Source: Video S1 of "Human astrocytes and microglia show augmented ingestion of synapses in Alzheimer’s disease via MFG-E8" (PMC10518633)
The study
The authors examine post-mortem human brain for synaptic protein inside astrocytes and microglia, then give cultured glia synapse-enriched fractions (synaptoneurosomes) prepared from brains of people with or without Alzheimer's disease, and test what affects their handling.

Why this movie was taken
It is part of the live-imaging assay on cultured astrocytes. Primary human fetal astrocytes (a purchased line) were given synaptoneurosomes from Alzheimer's temporal cortex, tagged with pHrodo-Red. Grey is phase contrast; red is pHrodo-Red, a dye that becomes brighter in acidic surroundings such as the phago-lysosomal compartment. Single panel, IncuCyte S3 system, 20X objective. The methods state one image every 2 h for up to 48 h; the printed clock (days, hours, minutes) runs from 0d 0h 17m to 2d 4h 17m. No scale bar is visible in the frames seen. The paper does not identify the individual clumps and particles in view.

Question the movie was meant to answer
Does the pHrodo-Red signal change over time in astrocytes given this material, and if so, when and where?

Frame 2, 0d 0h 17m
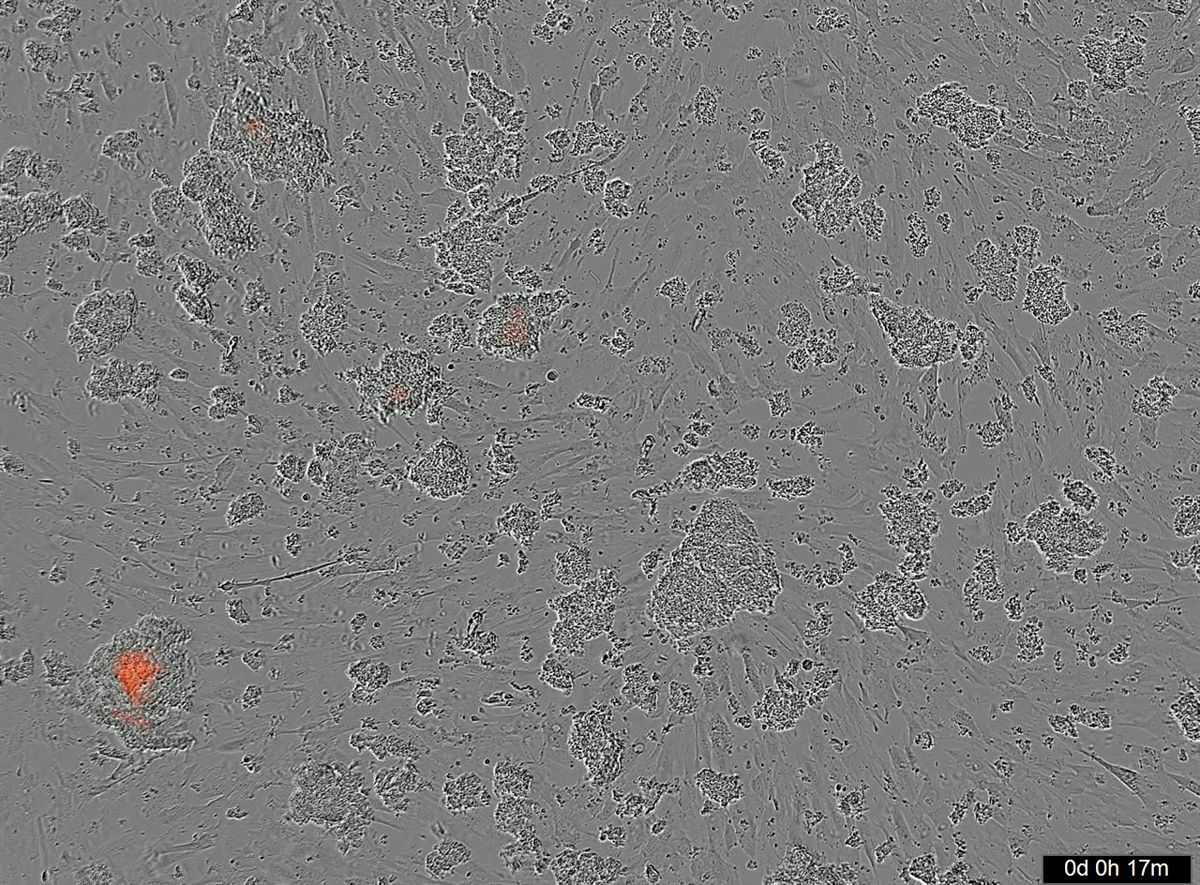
Human fetal astrocytes form the living layer here: flat, spindle-shaped or spread cells, faint in phase contrast, lying in loosely aligned sheets. Over and between them sit granular, refractile clumps and scattered particles. The same layer imaged just before, at 0 h, has no such clumps and no pHrodo signal, so these are the added material: probably synaptoneurosomes, pinched-off presynaptic terminals with attached postsynaptic pieces, that have aggregated and settled. In other work, astrocytes recognise synaptic debris through receptors such as MEGF10 and MERTK, wrap membrane around it by actin-driven engulfment, and then acidify the phagosome with proton pumps as it fuses with lysosomes, where proteases digest the cargo. Because pHrodo brightens in acid, the experiment asks whether and when Alzheimer's-derived material reaches such compartments.

At 17 minutes the astrocytes are well spread, and nearly all the material shows no detectable pHrodo signal, as expected if it is still outside cells at near-neutral pH. Four clumps are exceptions, one bright and three faint, each lit in only part of its mass. This is early for much phagosome maturation, so the signal may be residual fluorescence from heavily labelled material, though rapid local acidification cannot be excluded. Clump size alone does not explain it, since the largest aggregate shows no signal. These clumps are therefore a starting background; new signal within astrocyte bodies would be stronger evidence of uptake.

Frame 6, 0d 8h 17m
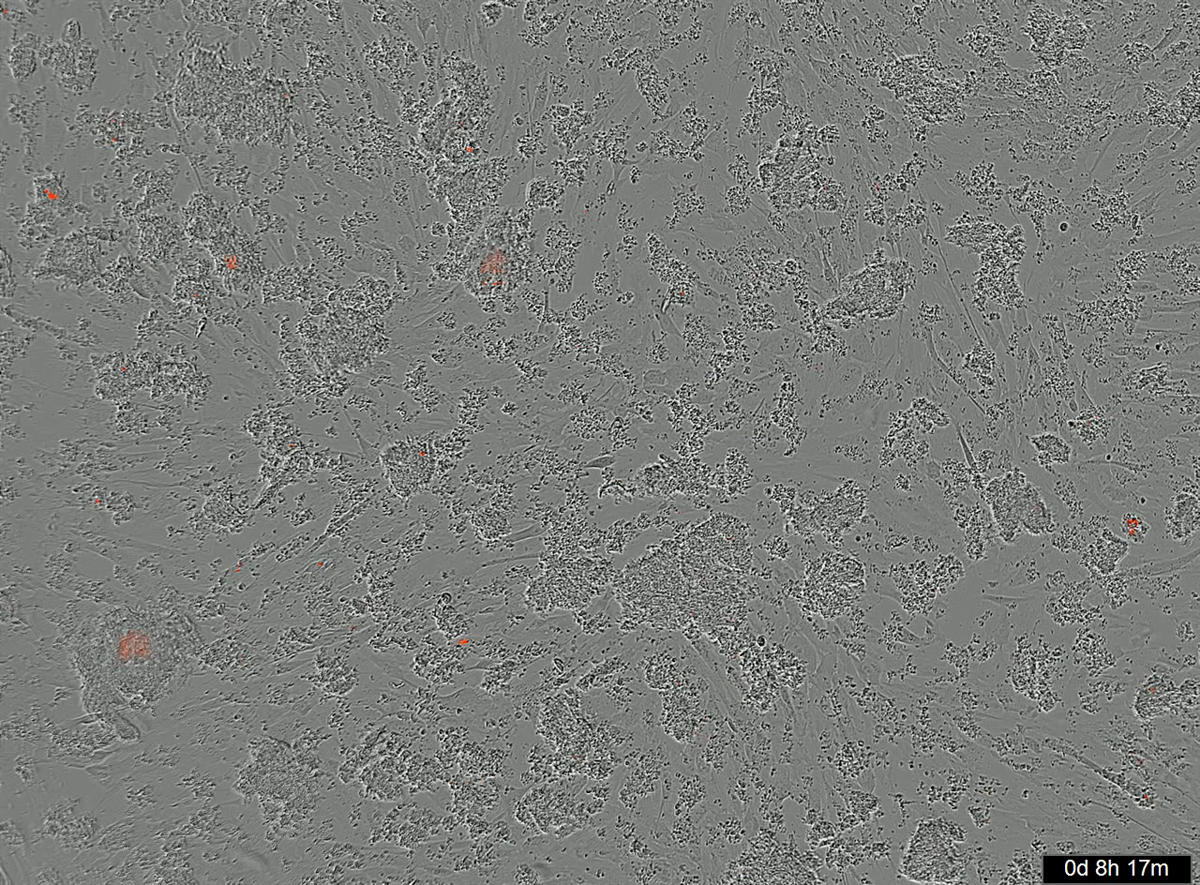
By 8 hours, small amounts of the Alzheimer's-derived material have probably begun to reach acidic compartments. pHrodo now lights many small puncta scattered across the culture, some on the edges of clumps and a few among elongated astrocytes between them. The stage moved sideways by about half a field from 2 to 6 hours, but the large unlit mound and the cells beside it stayed in view throughout. In that shared half no signal is detectable at 17 minutes, a couple of puncta appear at 2 hours, and several are present from 4 hours, so they are new. Most clumps stay unlit, so acidification is local. This fits astrocytes nibbling off fragments and acidifying them in phagosomes, though phase contrast cannot show whether each punctum is inside a cell.

The starting signals behave differently: the brightest clump has dimmed and its lit core has shrunk to about a third of its area, and the uppermost of the faint clumps has lost its glow. Background fading, bleaching or a change of focus could each do this. Meanwhile loose grains cover more of the cell layer by 2 hours, probably in part because suspended material settles, and the compact clumps loosen into ragged spreads by 4 to 6 hours, either because astrocytes pull them apart or because they disperse passively. Both would expose more particles to astrocyte membranes.

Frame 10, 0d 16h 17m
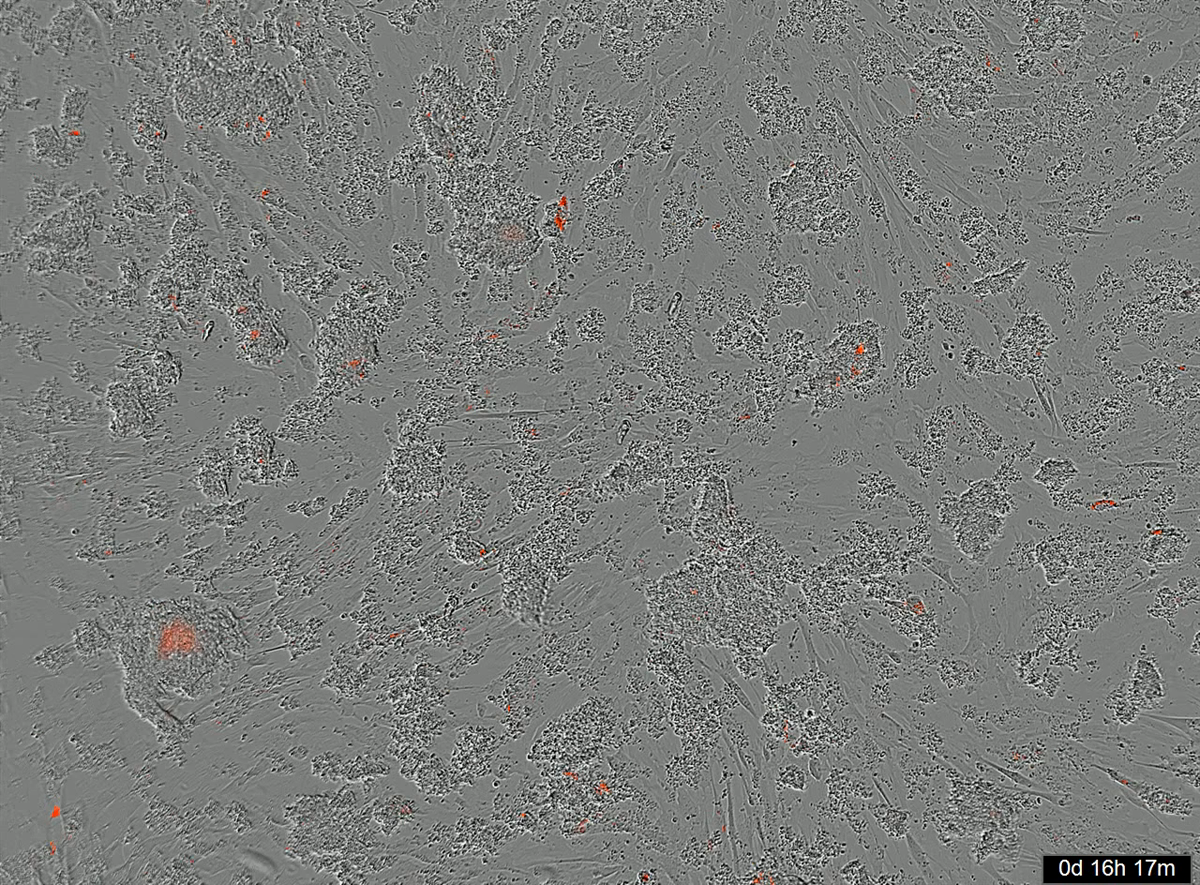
Delivery of Alzheimer's-derived material into acidic compartments is probably continuing in the astrocytes, gradually and unevenly. By 16 hours pHrodo puncta are more numerous and some have joined or grown into brighter clusters and streaks. Several lie at clump margins or along elongated cells. One intense, elongated signal beside the upper lit clump is obvious from 14 hours; its shape would fit loaded phagosomes packed into a narrow astrocyte body, though the cell's outline is not clear. Individual puncta come and go between frames, but the overall increase persists.

The clumps also move in different directions, and some tighten and round up, leaving clearer ground between them. That favours astrocytes crawling and pulling on attached material over the passive dispersal considered earlier. Most of the material remains unlit, so acidification still lags far behind supply. The largest lit core rises and dips between frames without steady decay, so its earlier dimming was weak evidence for fading background.

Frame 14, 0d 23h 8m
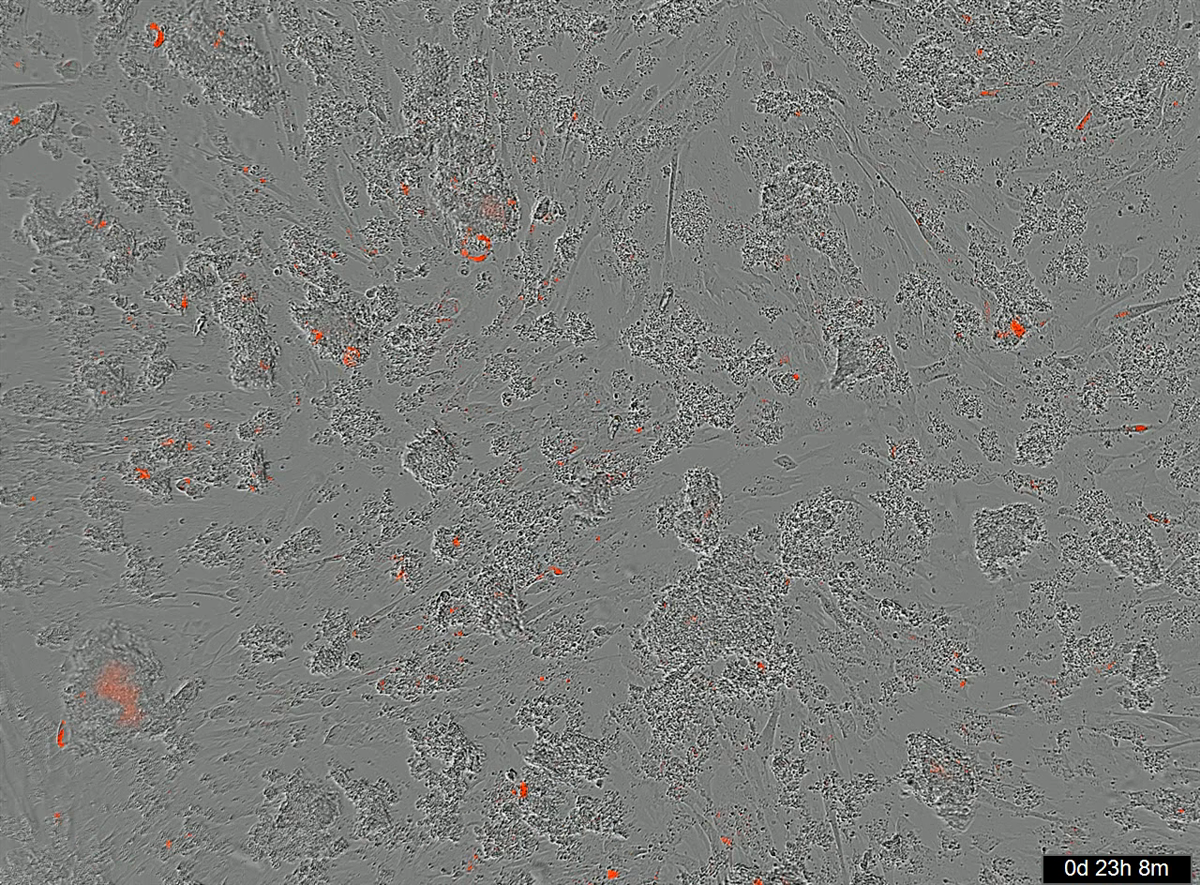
Astrocytes are probably accumulating acidified Alzheimer's-derived material faster than they clear it: between 16 and 23 hours the area lit by pHrodo about doubles, with patches more numerous and often larger and the clearest gain after about 20 hours. Some now form arcs or rings, including one at the lower edge of the upper lit clump. Such shapes would fit loaded phago-lysosomes packed around a nucleus, or cargo lining a large vacuole, and favour an intracellular location. The intense signal beside that clump at 16 hours moves below it by 20 hours and appears to become the arc at its edge, as if carried by a crawling cell.

Many patches keep their places over the last 51 minutes, so the earlier coming and going probably reflects cell movement and focus more than rapid acidification and loss. The core of the largest lit clump has enlarged since 20 hours; calling it mostly background now looks too simple, since cells within or beneath it may be acidifying cargo. Most material, including the large mound, remains unlit.

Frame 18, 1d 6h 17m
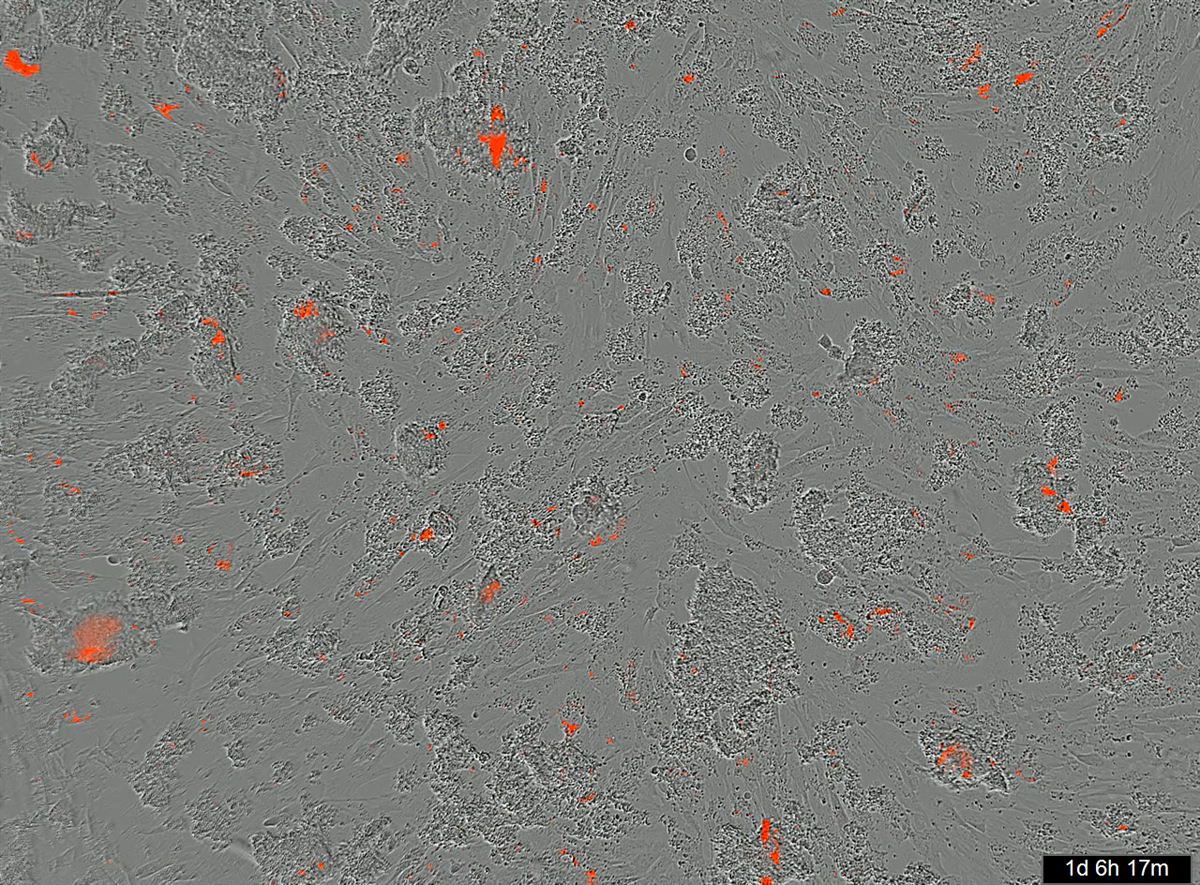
Astrocytes are loading more Alzheimer's-derived material into acidic compartments, in both more and larger deposits: between 23 and 30 hours the area lit by pHrodo more than doubles, and the number of large patches about triples while small ones also multiply. Some deposits grow heavier by gathering. The ring at the lower edge of the upper lit clump persists until about 26 hours; by 28 hours that clump has rounded up and holds several intense patches, which form one dense central mass by 30 hours. Merging loaded compartments or cells drawn together by contraction could produce this as well as new uptake.

New acidification is better supported by the spread of new patches across the field, and by two compact clumps that were almost unlit at 23 hours and gain distinct pHrodo signal between 26 and 30 hours. In one, an open ring at 28 hours gives way to marginal spots two hours later, probably because a loaded cell moved or changed shape; digestion is possible but not shown. Cores elsewhere also split or shift, so local dimming need not mean clearance. Most material still remains unlit.

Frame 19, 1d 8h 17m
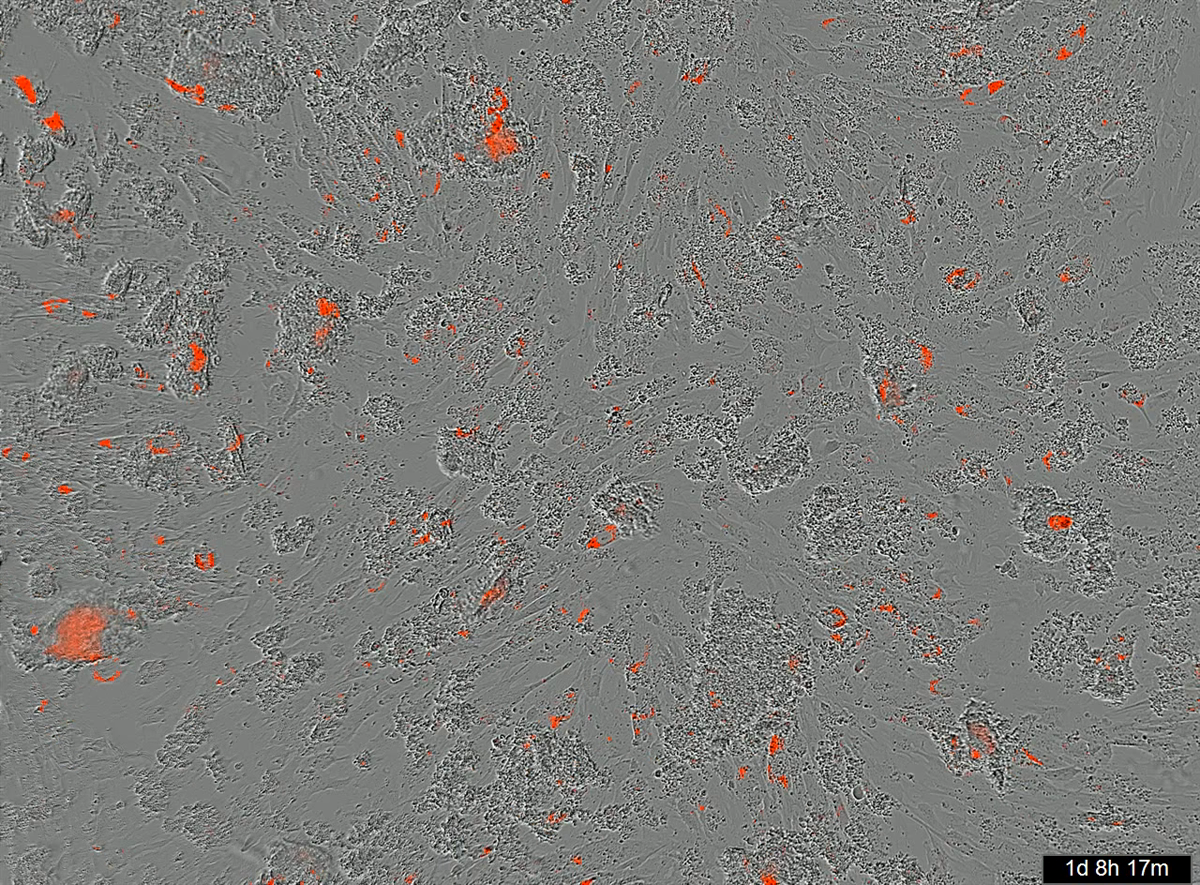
Astrocytes are still loading Alzheimer's-derived material into acidic compartments, and are probably packing those compartments around their nuclei. The area lit by pHrodo rises by about half in two hours, though sharper focus contributes. Among the aligned cells at the left, pHrodo patches now flank an oval, lens-shaped body in an elongated cell, and a loose ring of weak puncta has apparently become a compact, bright U. A new ring also appears in a nearby clump. Phago-lysosomes are known to be carried along microtubules toward the cell centre, as shown for phagosomes in macrophages (PMC5719076), which would crowd them around a nucleus; a large vacuole or a rounding cell could also explain the U.

The mid-right clump, almost unlit at 30 hours, now holds a lit core and a bright spot at its edge. It had already carried a lit core at 26 hours and a spot at 28, so this is probably signal returning as loaded cells move or come back into focus, and not first uptake there. In the clump farther right, separate spots have given way to one compact focus, more like regrouping than uptake. Small patches remain widespread, and most material is still unlit.

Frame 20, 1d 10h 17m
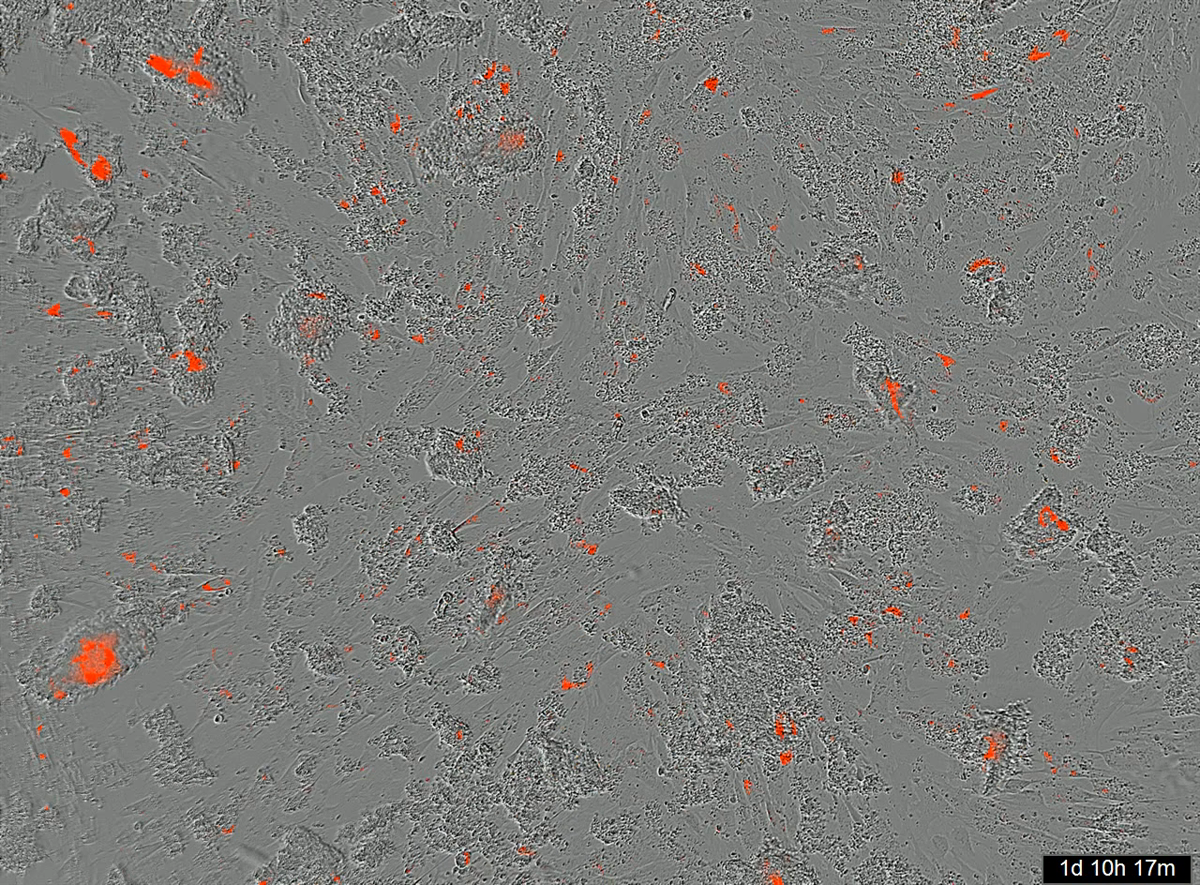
Over these two hours the astrocytes mostly rearrange acidified Alzheimer's-derived material, with no clear net gain. The compact U of pHrodo signal in the lower left has probably become two patches flanking a lens-shaped body in an elongated cell. If it is the same cell, a rounded astrocyte has respread with its phago-lysosomes still beside the nucleus, which makes a large vacuole less likely. In the rightmost clump, the compact focus has opened into a hook as the clump tightens to a triangle, consistent with the regrouping inferred earlier.

Cell traction probably drives much of this: two intense patches at the upper left have moved together onto a compact clump, trailing a thin process, and a taut, lit strand runs from a central clump. The neighbouring upper-left clump gains intense patches, from new acidification or arriving cells. Two other clumps lose bright deposits, leaving diffuse cores; dispersal, burial out of focus or digestion could explain this. The dense central mass I described at 30 hours was therefore not a stable end state.

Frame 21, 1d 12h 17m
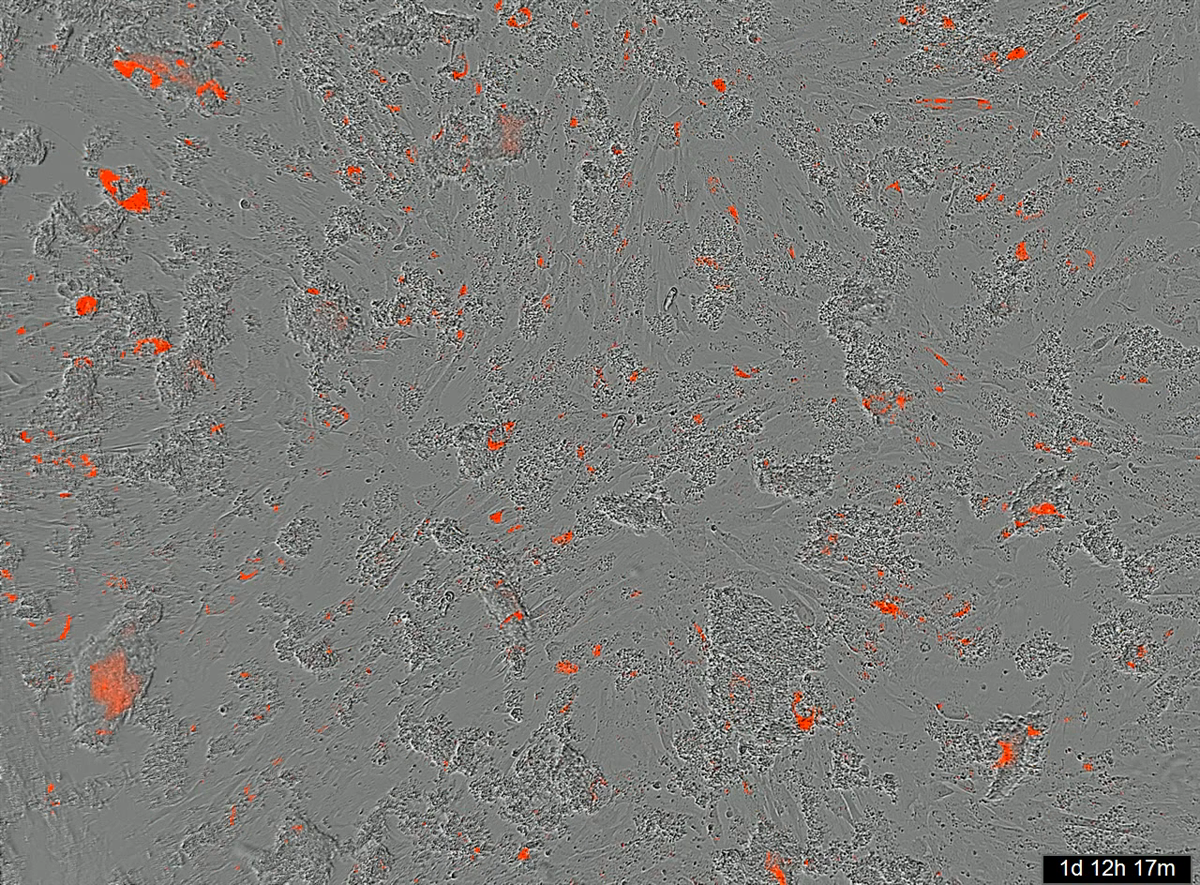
Astrocytes gain more acidified Alzheimer's-derived material in these two hours, with the area lit by pHrodo up by about a fifth, and its arrangement looks increasingly perinuclear. Across the left of the field, including on open ground away from large clumps, several pHrodo arcs or paired patches now curve around clear oval spaces. That is the pattern expected if phago-lysosomes crowd beside nuclei in spread cells, and it is harder to explain by dye stuck to loose debris, although the nuclei are unlabelled.

Movement accounts for much of the rest. The two upper-left patches have joined into a U around their clump, the taut lit strand from the central clump is gone, perhaps because its cell retracted, and the rightmost clump's hook has flattened into a basal patch. Near the left edge, a compact round body is now filled with signal, probably a loaded cell rounding up; division, detachment or death cannot be told apart.

The largest lit clump has changed shape and its core is dimmer and more diffuse. Given its earlier rises and dips, spreading or lost focus is as likely as digestion.

